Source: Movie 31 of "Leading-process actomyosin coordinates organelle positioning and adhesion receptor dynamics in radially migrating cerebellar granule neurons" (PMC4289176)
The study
The authors culture cerebellar granule neurons from postnatal day 7 C57BL6 mice, which migrate along glial fibres in the dish, and film labelled organelles and adhesion receptors. They test what myosin II and actin dynamics do in these migrating neurons.

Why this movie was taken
It is part of the drug tests on cell adhesions. Neurons express Cadm3-pHluorin, an adhesion receptor of the immunoglobulin superfamily found at neuron-neuron and neuron-glia contacts. pHluorin fluoresces only at neutral pH, so the signal reports Cadm3 at the cell surface. One channel, shown in grey, one panel. A migrating neuron is filmed first without drug, then blebbistatin (inhibits myosin II motors) is added to the bath and filming continues for about 28 min. The movie caption gives 100 µM, the figure legend 50 µM. The moment of addition is not marked in the two frames seen; from the stated times it should be near 18 min. Spinning-disk confocal, 24 frames about 2 min apart, clock (h:min:s) from 00:00:41 to 00:46:45. Scale bar 10 µm.

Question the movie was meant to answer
How do the surface Cadm3 signal and the position of the cell body behave before and after blebbistatin is added?

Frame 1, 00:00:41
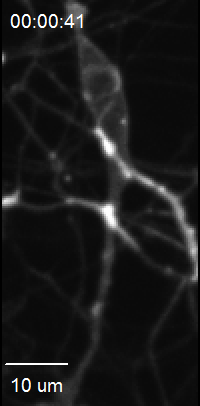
A cerebellar granule neuron migrates by extending a leading process along a fibre and then moving its nucleus and cell body into it in steps. Its surface receptors must grip neighbouring cells ahead and release them as the soma passes. Cadm3 is one such receptor, binding partner molecules across cell contacts, while actin flow and myosin II contraction are thought to supply the pulling force and to help remodel adhesions. Blebbistatin, added later, will test whether receptor distribution and soma movement depend on myosin II.

At this point, before drug, the neuron is polarised: its spindle-shaped soma tapers into a long process toward the scale-bar end, probably the leading process, though one frame cannot prove direction. Cadm3-pHluorin is faint over the soma but intense in patches just ahead of it and farther along the process, where other neurites cross. These are probably adhesions with concentrated surface Cadm3, although brightly expressing neurites or overlapping membranes could contribute. A weak ring outlines the nucleus, perhaps receptor in the near-neutral endoplasmic reticulum, so not every signal need be surface Cadm3. The nucleus still lies behind both bright contacts, giving a reference for later movement.

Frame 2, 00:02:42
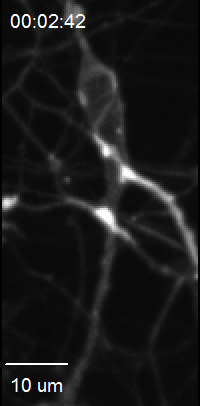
Before drug, the neuron begins to shift its soma toward the bright contacts, which supports the direction inferred earlier. The clearest sign is at its rear, where the broad cytoplasm behind the nucleus has narrowed into a thin trailing process. The nucleus itself has advanced only slightly, by under about 1 µm, so this is not yet a full nuclear step. Actomyosin traction or rear contraction could produce this change, but the frames do not separate them.

Cadm3 at the contacts rearranges within the same two minutes. The patch nearest the soma becomes more compact, while the next junction, where the bright neurite meets the leading process, brightens strongly. The farther contact stays strong and changes shape. Receptor may be clustering at the forward junction by lateral movement or local exocytosis, but the neurite also reshapes, so membrane bunching or a focus change could add to the gain. These adhesions are therefore dynamic before myosin II is inhibited.

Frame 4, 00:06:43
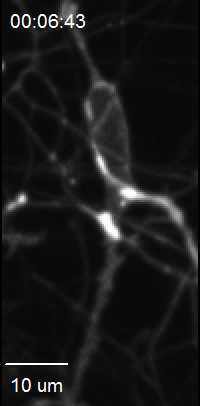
The neuron now makes a clear somal step, still before drug. Its rear barely moves for the first two minutes, then advances about 2.5 µm in the next two, drawing out the thin trailing process as the soma elongates and fills the base of the leading process. This saltatory pattern fits force building up before release, probably by actomyosin, though the frames do not show the force itself.

The Cadm3-rich junction ahead of the soma moves about 3 µm in the same direction, mostly during the same fast phase, and its bright neurite bends forward. The patch nearest the soma becomes a streak along the advancing cell's flank. The soma is therefore probably pushing or dragging this neurite while adhering to it, so the near junction is not the fixed reference I suggested earlier. The farther contact stays intense, lengthens and then compacts, shifting only about 1 µm; the gap between the two contacts shrinks. Surface Cadm3 thus persists at contacts that deform as the soma moves.

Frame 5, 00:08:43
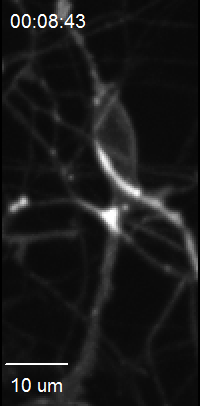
Still before drug, the neuron draws up its rear while its front holds nearly still. The broad back of the soma narrows and the main cell body starts roughly 2 µm farther forward, whereas the front stays lodged against the bright neurite and the right flank bulges slightly. Rear contraction pushing the soma against this obstacle could explain the shape, though a pull from ahead is not excluded.

Cadm3 along the front flank now forms one continuous band joining the former streak and near junction, so these are probably parts of a single contact with the neurite rather than the two adhesions I described earlier. The neurite also straightens, so realignment may bring membrane together without new receptor delivery. The small rear-flank streak has gone, leaving only a spot near the trailing process, consistent with local adhesion loss or redistribution. The far contact compacts into a wedge and moves about 1 µm toward the soma, as if under tension.

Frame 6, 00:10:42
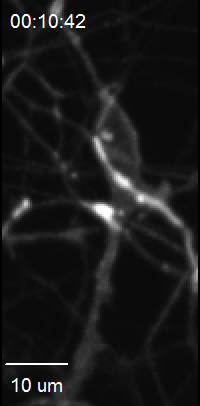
Still before drug, the neuron redistributes Cadm3 along its front flank while its soma edges forward only a little. The rear narrows and draws in by about 1 µm, and the faint cytoplasm between the near band and the far contact broadens. The leading-process base is therefore probably filling as soma contents squeeze past the neurite, although the nucleus has not clearly crossed it.

The Cadm3 band, continuous two minutes ago, now resolves into a rear streak, a dense middle patch and a small spot at its forward end, joined by dimmer stretches. Because the band barely moves, the receptor has probably clustered within a persisting contact; membrane bunching or local endocytosis could also contribute. A new spot beside the band's rear end could be surface receptor or a near-neutral compartment.

The far contact changes from a wedge to an oval and shifts about 1.5 µm back toward the soma and along its neurite. Tension from the cell could explain this, as could the neurite's own movement.

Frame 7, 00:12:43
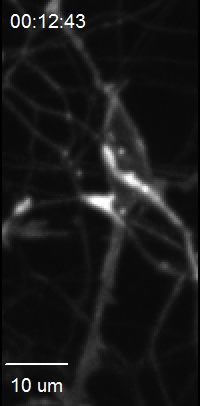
Still before drug, the neuron stretches rather than completing a clean step: its widest part shifts forward and sideways along the neurite, while its rear tapers and slips back by about 1 µm. Forward pull on a soma still held behind could produce this, though neighbouring neurites also shift toward the cell by 1-2 µm while others hardly move, so part of the displacement probably comes from the whole network under uneven tension.

The near Cadm3 contact deforms with the soma. Its rear streak follows the flank forward by about 2 µm, while its forward spot moves back toward the soma and closes on the middle patch. The band therefore shortens and kinks, and the neurite beyond straightens. Receptor may be concentrating there, but folding would bunch membrane too.

The far contact moves another 1.5 µm or so somaward and becomes triangular, one corner drawn along the leading-process base. A small Cadm3 spot beside it hardly moves, so this looks like local remodelling, perhaps actomyosin-driven, rather than stage drift.

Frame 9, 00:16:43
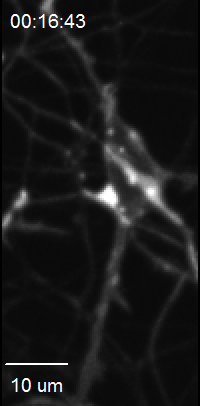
Still before the stated drug addition, the neuron pushes its soma further into the leading-process base. Its rear narrows from a taper into a neck about 4 µm long while the tip stays nearly in place, and the space between the two main contacts becomes a broad, rounded compartment with a dim centre. The front of the nucleus may be squeezing through there, but without a nuclear label this is a guess. Rear actomyosin contraction or a pull from ahead would both fit.

Cadm3 in the near contact shifts toward its forward end, as the rear streak fades and the forward spot enlarges. The band also straightens and lengthens by roughly 1.5 µm, so the shortening and kinking at 12:43 was reversible, which favours folding over lasting receptor concentration. The far contact keeps moving somaward, by about 1.5 µm, while its neurite-side tip lags, so it compacts against the cell. A patch brightens on the opposite rear flank, suggesting a new or reinforced adhesion.

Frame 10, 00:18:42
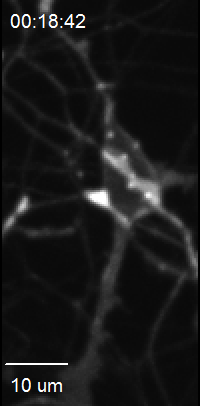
The neuron broadens at the leading-process base while its rear shoulder draws forward by roughly 1.5 µm, lengthening the thin neck behind it. The dim compartment between the main contacts enlarges and its front edge becomes sharply outlined, so soma contents, perhaps the nucleus, are probably still squeezing past the bright neurite from behind. The far Cadm3 contact reverses its somaward movement, shifting about 1.5 µm outward and becoming a wedge again. The swelling soma may push it away, or cell tension may have relaxed.

In the near contact, Cadm3 spreads from dense spots into a broader, more even, kinked band. Receptor dispersal, membrane unfolding or a small focus change could all explain this. The opposite rear-flank patch shrinks to a spot, weakening my suggestion of a reinforced adhesion there.

Farther ahead, the leading process flattens into a broad, dim sheet, probably through actin-driven spreading. The stated times put blebbistatin near now, but the signal, background and frame clock run on without a break, so the drug may not yet be in the bath. Similar contact remodelling occurred earlier in any case, so this interval cannot establish a drug effect.

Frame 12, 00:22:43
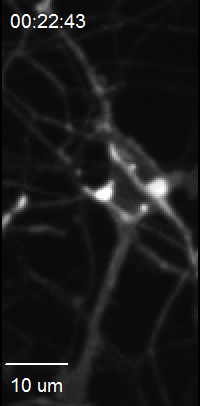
The front of the soma stops over these four minutes, while its rear finishes drawing in and the neuron keeps rearranging Cadm3 at its contacts. The rear flank advances by about 1 µm up to 20:43 and then holds, and the front edge of the dim compartment stays within about 0.5 µm. Lost myosin II force would predict a stall, but so would an ordinary pause or the neurite lying across the cell. Nothing in the signal or clock marks the drug's arrival yet.

In the near contact, Cadm3 first gathers into two patches. The rear one then thins to a streak, while the forward one becomes an intense mass about 3 µm wide beside the neurite. Receptor may flow or be delivered there, though folded membrane could add signal. A small spot separates from the band and travels about 2 µm along the compartment's front edge. The far contact moves about 1 µm somaward and sends a point along the cell flank. Adhesion remodelling therefore continues about as vigorously as before 18 min, which suggests that myosin II is not yet strongly inhibited.

The distal sheet narrows at its base, so its spreading was brief.

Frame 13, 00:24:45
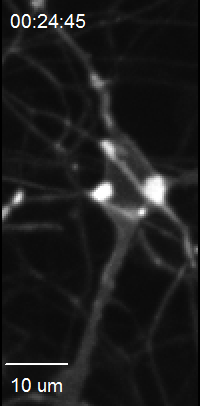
The neuron's soma stays stalled while filming was probably interrupted to add blebbistatin. The whole field, including empty background and unrelated neurites, brightens at once by roughly 15% and shifts by about 0.7 µm, and the two-minute clock slips by two seconds. The companion JAM-C blebbistatin movie shows the same background step at a gap in its clock. Drug therefore probably entered after 22:43, later than the stated 18 min; blebbistatin is itself fluorescent [PMC4886532], which may add to the background. Allowing for the field shift, the front edge of the dim compartment has not moved and the rear flank draws in by only about 0.5 µm.

In the near contact, the middle spot disappears and leaves an even, dim strand, while the rear streak thickens and the forward mass lengthens from about 3 to over 4 µm. Part of that gain is the field-wide brightening; receptor flow along the contact or bunched membrane could supply the rest. The far contact rounds up, losing the point along the cell flank, perhaps because pulling tension has eased. Behind the soma, the patch at the trailing-process base disperses and a spot farther back brightens well beyond the field-wide change, perhaps the same receptor pool moving away.

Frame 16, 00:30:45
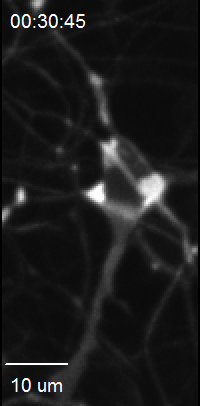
The front of the neuron has now been stalled for about 12 minutes, the last 6 or so since drug probably arrived, longer than its earlier pauses. The front edge of the dim compartment stays within about 0.5 µm, while the rear flank draws in by a final 0.5-1 µm before settling. This fits lost myosin II force, but the front had already stopped before the probable addition, and this is one cell with no washout.

Surface Cadm3 still remodels, but the change from one frame to the next falls to about half its earlier level within four minutes, and neighbouring neurites quieten too. The small front-edge spot drifts back and joins the forward mass as a tail, so its earlier separation was temporary. The mass loses some intensity without shrinking much, by about the same fraction as unrelated neurites, so bleaching can explain it without receptor loss. The rear streak becomes forked, sending one limb along the cell flank.

The far contact turns from rounded to triangular, flat against the cell and pointed along its neurite, with its centre about 1 µm farther out. This weakens my suggestion that rounding marked lasting loss of tension. Residual tension, actin-driven membrane movement or the neurite's own pull could shape it.

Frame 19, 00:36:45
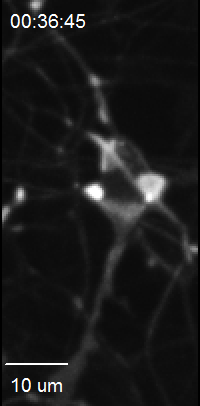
The neuron stays stalled, about 12 minutes after drug probably arrived, but its contacts can still extend membrane. The soma rear and the front edge of the dim compartment stay within about 0.5 µm, so the stall now exceeds every earlier pause and better fits lost myosin II force.

From the rear of the near contact, a Cadm3-bearing spike grows about 2.5 µm away from the soma, within four minutes, then holds. It lies in line with the strand and the bright neurite, so it may be that neurite's tip growing past the soma, or a protrusion of the soma itself. Actin polymerisation could drive either without myosin II. The flank limb also sharpens into a thin line.

The forward mass becomes more even, and its tail shortens into a compact spot; receptor spreading or membrane folding could do this. The far contact rounds up again, so its shape fluctuates without a lasting trend. The leading-process shaft dims along with faint neurites elsewhere, so bleaching or a small focus change is a likelier cause than loss of cytoplasm or receptor.

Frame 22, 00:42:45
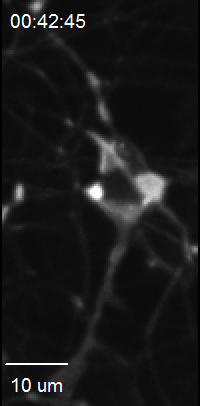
The neuron remains stalled about 18 minutes after drug probably arrived, its rear and the front edge of the dim compartment again holding within about 0.5 µm. The stall continues to fit lost myosin II force, but adhesion receptor still moves on a small scale.

The compact Cadm3 spot at the base of the forward mass slides about 1.5 µm along the compartment's front edge in two minutes, creeps slightly farther, then fades into a short, even tail. This repeats the earlier out-and-back excursion, so receptor or a small membrane fold probably shifts there without a lasting new contact forming. Actin flow or lateral movement could suffice. The forward mass itself barely changes, and the spike keeps its length, so its growth was a discrete burst.

The rear streak dims gradually, but unrelated neurites dim by nearly the same fraction, so bleaching probably accounts for most of this rather than receptor dispersal or internalisation.

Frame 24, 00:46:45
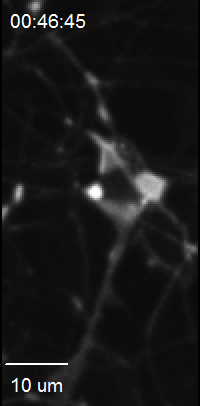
The neuron ends the movie still stalled, about 22 minutes after drug probably arrived, with its soma rear and the front of the dim compartment essentially unmoved. That compartment is about 5-6 µm across, near the size of a granule neuron nucleus, so much of the nucleus is probably parked there. Its interior is clearly brighter than the empty background, as expected for a soma with weakly labelled membrane rather than a gap between processes, although glow from the bright contacts adds some signal. The rest of the soma still lies behind the bright strand, so the neuron seems caught astride this neurite.

Surface Cadm3 now changes only slightly, at roughly a quarter of the frame-to-frame rate seen before the interruption. The forward mass goes from rounded to angular in place and its tail thins and shortens, probably through membrane reshaping or local receptor movement. The far contact and the rear spike hold.

Earlier, the soma advanced in steps while contacts deformed and shifted with it; afterwards, it stayed put while Cadm3 remained at the surface and rearranged less and less. Myosin II is thus probably needed for somal movement and large contact displacement, but not to retain surface Cadm3. Obstruction by the neurite could also stall this one cell, and so could light damage, because blebbistatin is phototoxic below 500 nm [PMC4886532].

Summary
A cerebellar granule neuron migrates by moving its soma stepwise into a leading process, while actomyosin forces act through adhesions to neighbouring neurites and glia. Cadm3-pHluorin mainly reports surface receptor at these contacts. From 00:00:41 to 08:43, before drug, the broad rear of the soma advanced roughly 8 µm, leaving a thin trailing process, and the soma lodged against a bright neurite. The near Cadm3 contact stretched into a band along its flank. From 08:43 to 18:42 the neuron squeezed farther forward, with pauses, as the contacts kinked, straightened and shifted. Its front stopped by 18:42, while its rear drew in until about 20:43 and then crept slightly. The stated times place blebbistatin near 18 min, but a field-wide brightening, a shift and a slip in the clock between 22:43 and 24:45 suggest that it was added then. Afterwards the soma stayed put to 46:45. Cadm3 gathered into a large forward mass, mostly between 20:43 and 26:44, and a spike grew at the near contact's rear between 30:45 and 34:45. Remodelling slowed throughout this period. The dim compartment ahead of the bright strand is probably part of the soma and probably holds much of the nucleus.

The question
Partly answered. Before drug, the soma advanced in steps and Cadm3 contacts deformed and moved with it or against it (00:00:41, 08:43, 18:42). After the probable addition, the soma made no further step, with net shifts of about 1 µm or less. Bright Cadm3 contacts persisted, but their frame-to-frame change fell to about half within four minutes and to about a quarter by the end (24:45 to 46:45). Companion movies with blebbistatin (JAM-C) and jasplakinolide (Cadm3) show a similar quietening after their breaks in the clock. Myosin II is therefore probably needed for somal movement and large contact displacement, but not for keeping Cadm3 at the surface. Fading after 24:45 affects unrelated neurites too, so it is mostly bleaching rather than receptor loss. The answer stays partial because the front stalled about 4-6 min before the probable addition, the neurite may block the cell, blebbistatin is phototoxic under blue light [PMC4886532], and there is no vehicle or washout control.

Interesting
1. From 08:43 to 18:42 the far Cadm3 contact moved almost 4 µm toward the soma and rearward, opposite to migration, then largely stayed there. The neuron may pull on neurites as it advances. Moderately sure of the movement, unsure of the cause. Traction or tension-sensor imaging, or laser cutting of the neurite, would test it.

2. The elongated near contact became a compact mass that was already forming by 22:43, probably before the drug, and then persisted. Its gathering therefore need not reflect lost myosin II tension, though its persistence might. Low to moderate confidence, since one cell was filmed and the addition time is inferred. A membrane marker with Cadm3, photobleaching recovery and drug washout would separate these causes.

3. Between 30:45 and 34:45 a Cadm3-bearing spike grew about 2.5 µm despite blebbistatin, so protrusion may continue without myosin II. Confident it grew, unsure which cell owns it. Sparse two-colour labelling would identify the owner, and blocking actin assembly would test the mechanism.

